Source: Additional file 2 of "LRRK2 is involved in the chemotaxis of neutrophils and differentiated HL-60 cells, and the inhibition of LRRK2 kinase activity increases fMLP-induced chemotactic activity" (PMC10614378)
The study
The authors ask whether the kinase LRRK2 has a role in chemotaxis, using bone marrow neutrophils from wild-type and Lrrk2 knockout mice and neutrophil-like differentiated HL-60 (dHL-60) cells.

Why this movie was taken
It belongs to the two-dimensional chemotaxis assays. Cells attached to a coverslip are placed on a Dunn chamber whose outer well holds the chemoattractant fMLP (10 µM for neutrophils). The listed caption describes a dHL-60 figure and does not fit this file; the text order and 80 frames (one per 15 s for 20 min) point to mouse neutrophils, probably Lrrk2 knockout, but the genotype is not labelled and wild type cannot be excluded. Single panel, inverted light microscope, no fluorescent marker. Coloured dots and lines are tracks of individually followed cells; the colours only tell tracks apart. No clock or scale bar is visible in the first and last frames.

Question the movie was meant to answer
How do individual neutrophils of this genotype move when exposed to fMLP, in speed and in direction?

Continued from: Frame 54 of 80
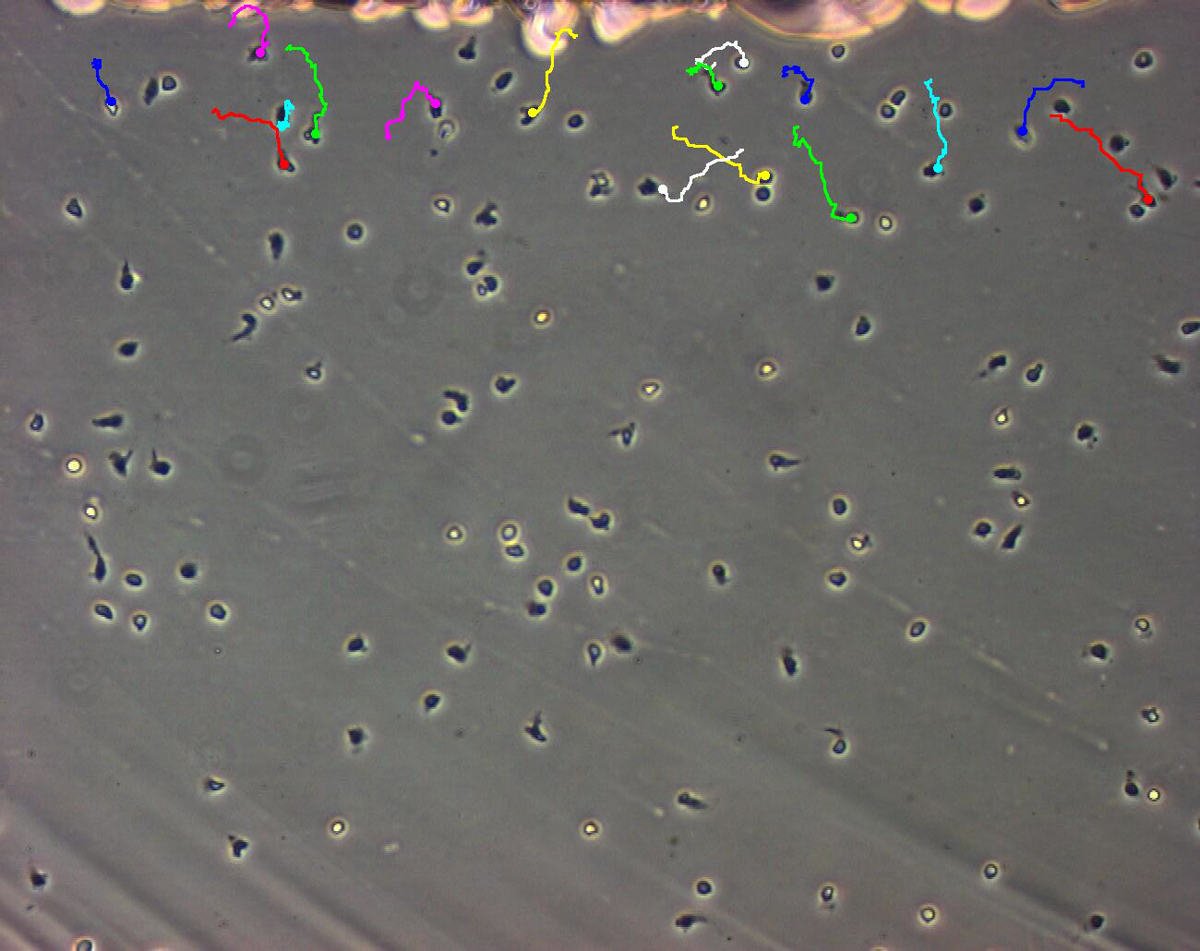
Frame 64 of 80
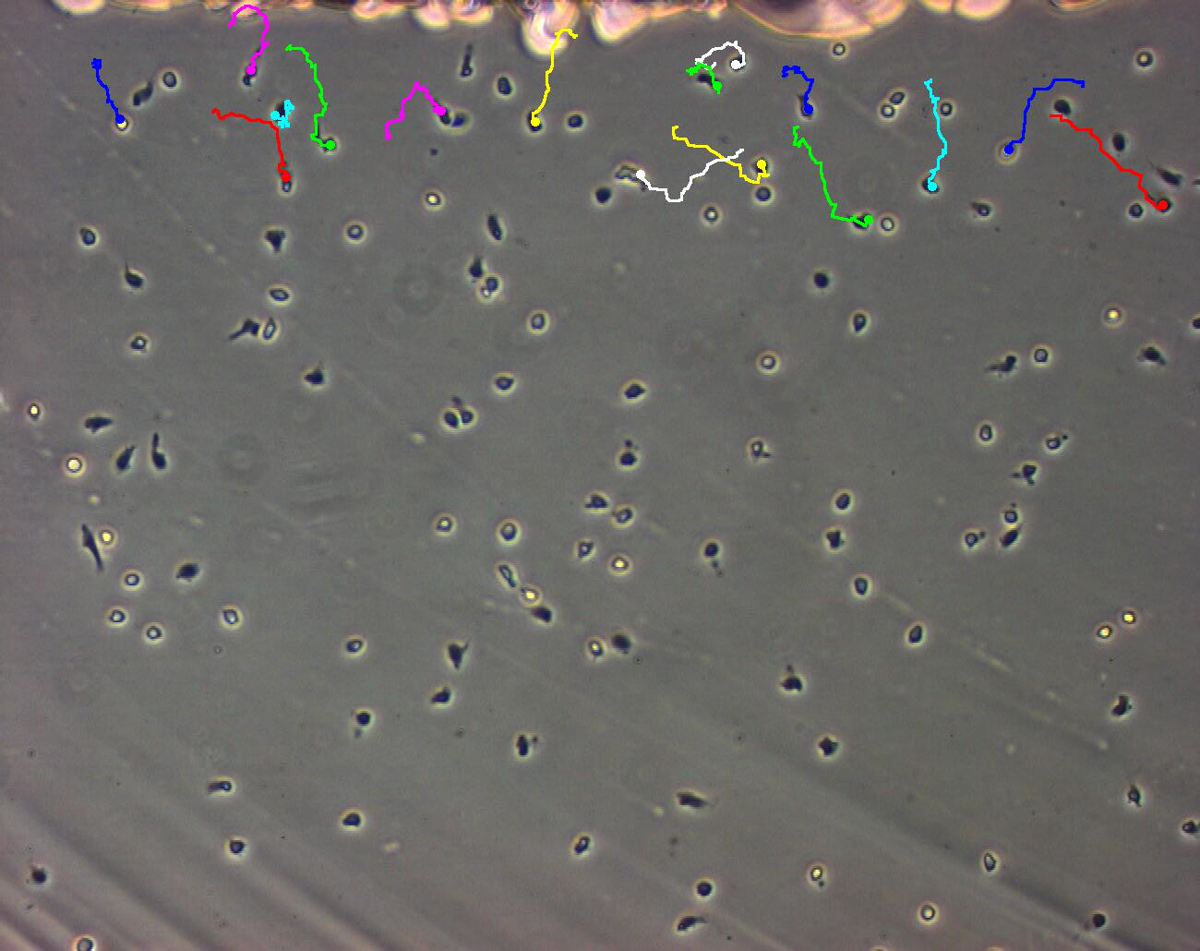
Some neutrophils keep one rear through repeated rounds of contraction and spreading, and this gives slow net travel. A mid-field cell switches between a rounded and a flat body several times over 2.5 minutes, while its tail stays on the same side and the body shifts about a body length away from it. The tail is therefore probably a true uropod, with cortical tension cycling without resetting the axis. It moves mainly along the chamber edge, so stable polarity need not mean aiming at fMLP. Three bright mid-field cells stay compact for a minute or more before flattening, so rounding can be a sustained but reversible state.

About half the followed cells gain half to one body length away from the edge; two step back toward it, and others slide sideways or stall. The bias near the edge continues but is slower, and movement farther away remains mixed, as weak guidance or persistence could explain.

On one side of the field a bright, round cell sweeps away from the edge, covering about four body lengths in its first 15 seconds and slowing after that. That is too fast for crawling, so it is probably unattached and carried by flow; the attached cells it passes keep their places.

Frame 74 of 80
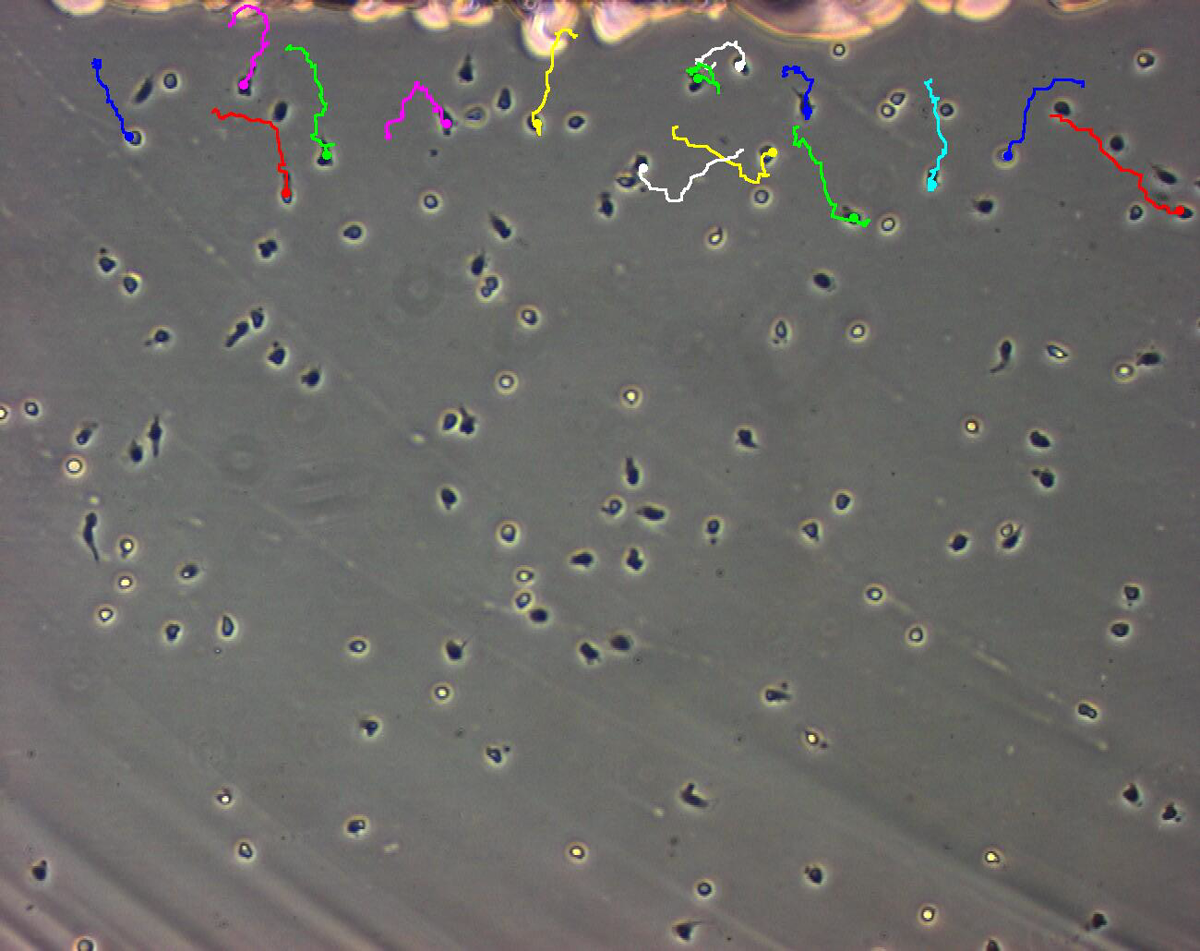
Attached neutrophils still crawl, but the bias away from the chamber edge weakens. Over 2.5 minutes, about five followed cells gain roughly half to one body length away from it. Others stall, and several double back along or toward the edge, so fronts probably persist longer than guidance holds them on course. One near-stationary cell stops being followed although it is still in place, so the remaining paths slightly favour movers.

Farther in, some cells crawl toward the edge. A round one flattens, advances more than a body length, then becomes compact again. A neighbour keeps its tail on the side away from the edge while its body creeps the other way, as expected if myosin contracts a stable rear.

On one side of the field, two more bright, round cells sweep in succession away from the edge. Each covers several body lengths within 15–30 seconds, then slows, and the second comes to rest beside an attached cell. That is too fast for crawling, so they are probably loose and carried by flow. The attached cells along their route are not carried with them, so flow is an unlikely sole cause of the slow edge-side bias, though it could disturb the gradient.

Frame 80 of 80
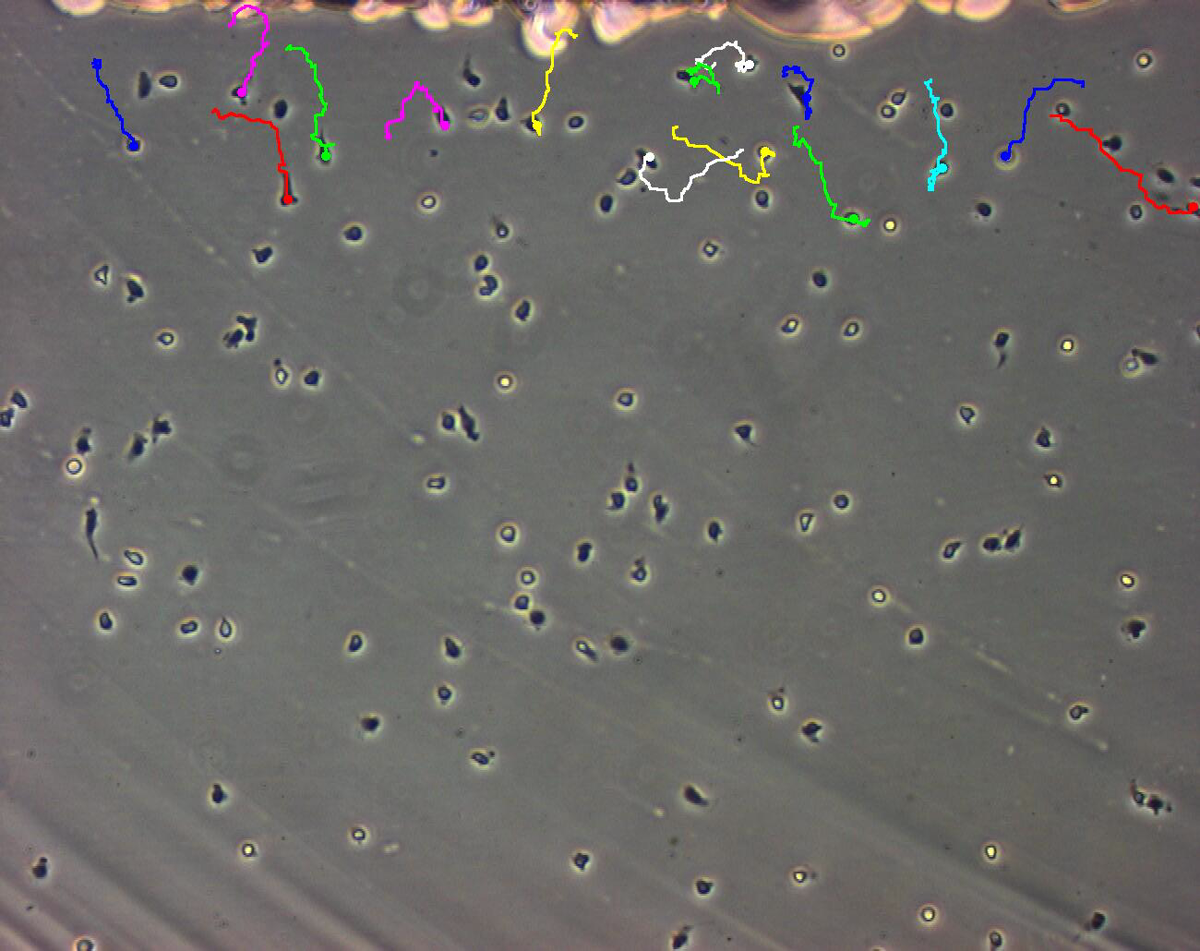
The neutrophils end the movie still cycling between contraction and spreading, but with little travel. Over 1.5 minutes most followed cells stall, three turn back toward the chamber edge by about half a body length or slightly more, and only a few edge away from it, supporting my view that the bias is weakening.

Polarity can outlast a contraction: one flat cell rounds up, then re-spreads within about a minute with its tail on the same side, probably held by a rear adhesion while cortical tension rises and falls. A long-compact cell spreads into a wedge almost in place as a flat neighbour rounds up and stays bright, so timing remains cell-autonomous.

Overall, nine of the fifteen paths still shown end about three to five body lengths farther from the edge; the others gain a body length or so at most, or run along it, and several meander or tangle. Motility is therefore clear and aiming uneven. In the companion mouse neutrophil movie, presumably wild type but also unlabelled, all fifteen followed cells end farther from the same kind of edge, typically by five to six body lengths against about three here. That fits weaker aim in this recording, but one movie each, unlabelled genotypes and hand-picked cells do not establish a LRRK2 effect.

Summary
Neutrophils crawl by coupling an actin-rich front to a myosin-contracted rear; fMLP is known to bias which side becomes the front through formyl peptide receptors. Here, fronts and rears formed readily but held a course unevenly. At the start, many cells were already flat and irregular, with mixed axes. By 5:15 (frame 22), most followed cells had made only short steps with no shared heading. Between 5:15 and 13:00 (frames 22–53), many near the chamber edge moved away from it, each gaining about one to four body lengths; this was fastest and best aligned from about 7:45 to 13:00 (frames 32–53). From 13:00 to the end (frames 53–80) the advance faded, and cells stalled, turned or doubled back. Mid-field cells shared only a weak drift away from the edge until about 10:45 (frame 44) and none afterwards; those farthest from the edge showed none. Throughout, cells alternated between thick, rounded and flat, spread forms, often out of step with neighbours, probably reflecting changing adhesion and cortical tension. Focus shifts changed brightness too, so outlines are the safer evidence. Loose cells swept past in flow three times after 14:15 (frame 58), without carrying attached cells along.

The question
The movie answers this partly. Followed neutrophils crawled slowly and unevenly: by 19:45, ten of the fifteen still followed lay roughly four to eight body lengths from their starts and the others about one to three; a sixteenth, nearly stationary, was dropped after about 16:30 (frame 67). Without a scale bar, speed cannot be given in µm/min. Nine ended about three to five body lengths farther from the edge, but paths meandered, and two neighbours crossed while moving oppositely along the edge (frames 22–44). The fMLP side is unmarked, yet in companion dHL-60 movies cells cross from the same kind of edge to the opposite one, so "away from the edge" is probably up the gradient, and this is probably weak chemotaxis. In the companion mouse neutrophil movie, presumably wild type, path lengths are only moderately greater, while all fifteen followed cells end farther from the edge, by a median of about five to six body lengths against three here. That suggests poorer aim more than poor motility in this recording. Genotypes are unlabelled, the cells were hand-picked and there is one movie each, so no LRRK2 effect is proven.

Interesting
1. Some cells round up and re-spread with the tail on the same side (frames 53–64, 74–80). A rear adhesion may preserve polarity while cortical tension cycles. I am fairly sure of the shape cycle, but unsure of its cause. Image myosin II, F-actin and adhesion by interference reflection, then inhibit ROCK.

2. Several cells stay in place for the whole movie while others nearby travel (compare frames 1, 22, 53 and 80). They may be immature, strongly adherent, poorly responsive or damaged. Their stillness is clear; the explanation is a guess. Combine tracking with maturity, viability and receptor staining, and add fresh fMLP.

3. Followed cells progress most between about 7:45 and 13:00, then many stall or reverse. The companion movie also slows after about 15:45, though its cells head away from the edge earlier and keep their course longer, so some of the slowing probably belongs to the assay rather than the genotype. Receptor desensitisation, a changing or flow-disturbed gradient, crowding or secreted LTB4 could explain it. I am fairly sure of the slowing. Measure the gradient with a fluorescent tracer, vary the fMLP dose, block LTB4 receptors, and compare labelled wild-type and knockout cells.

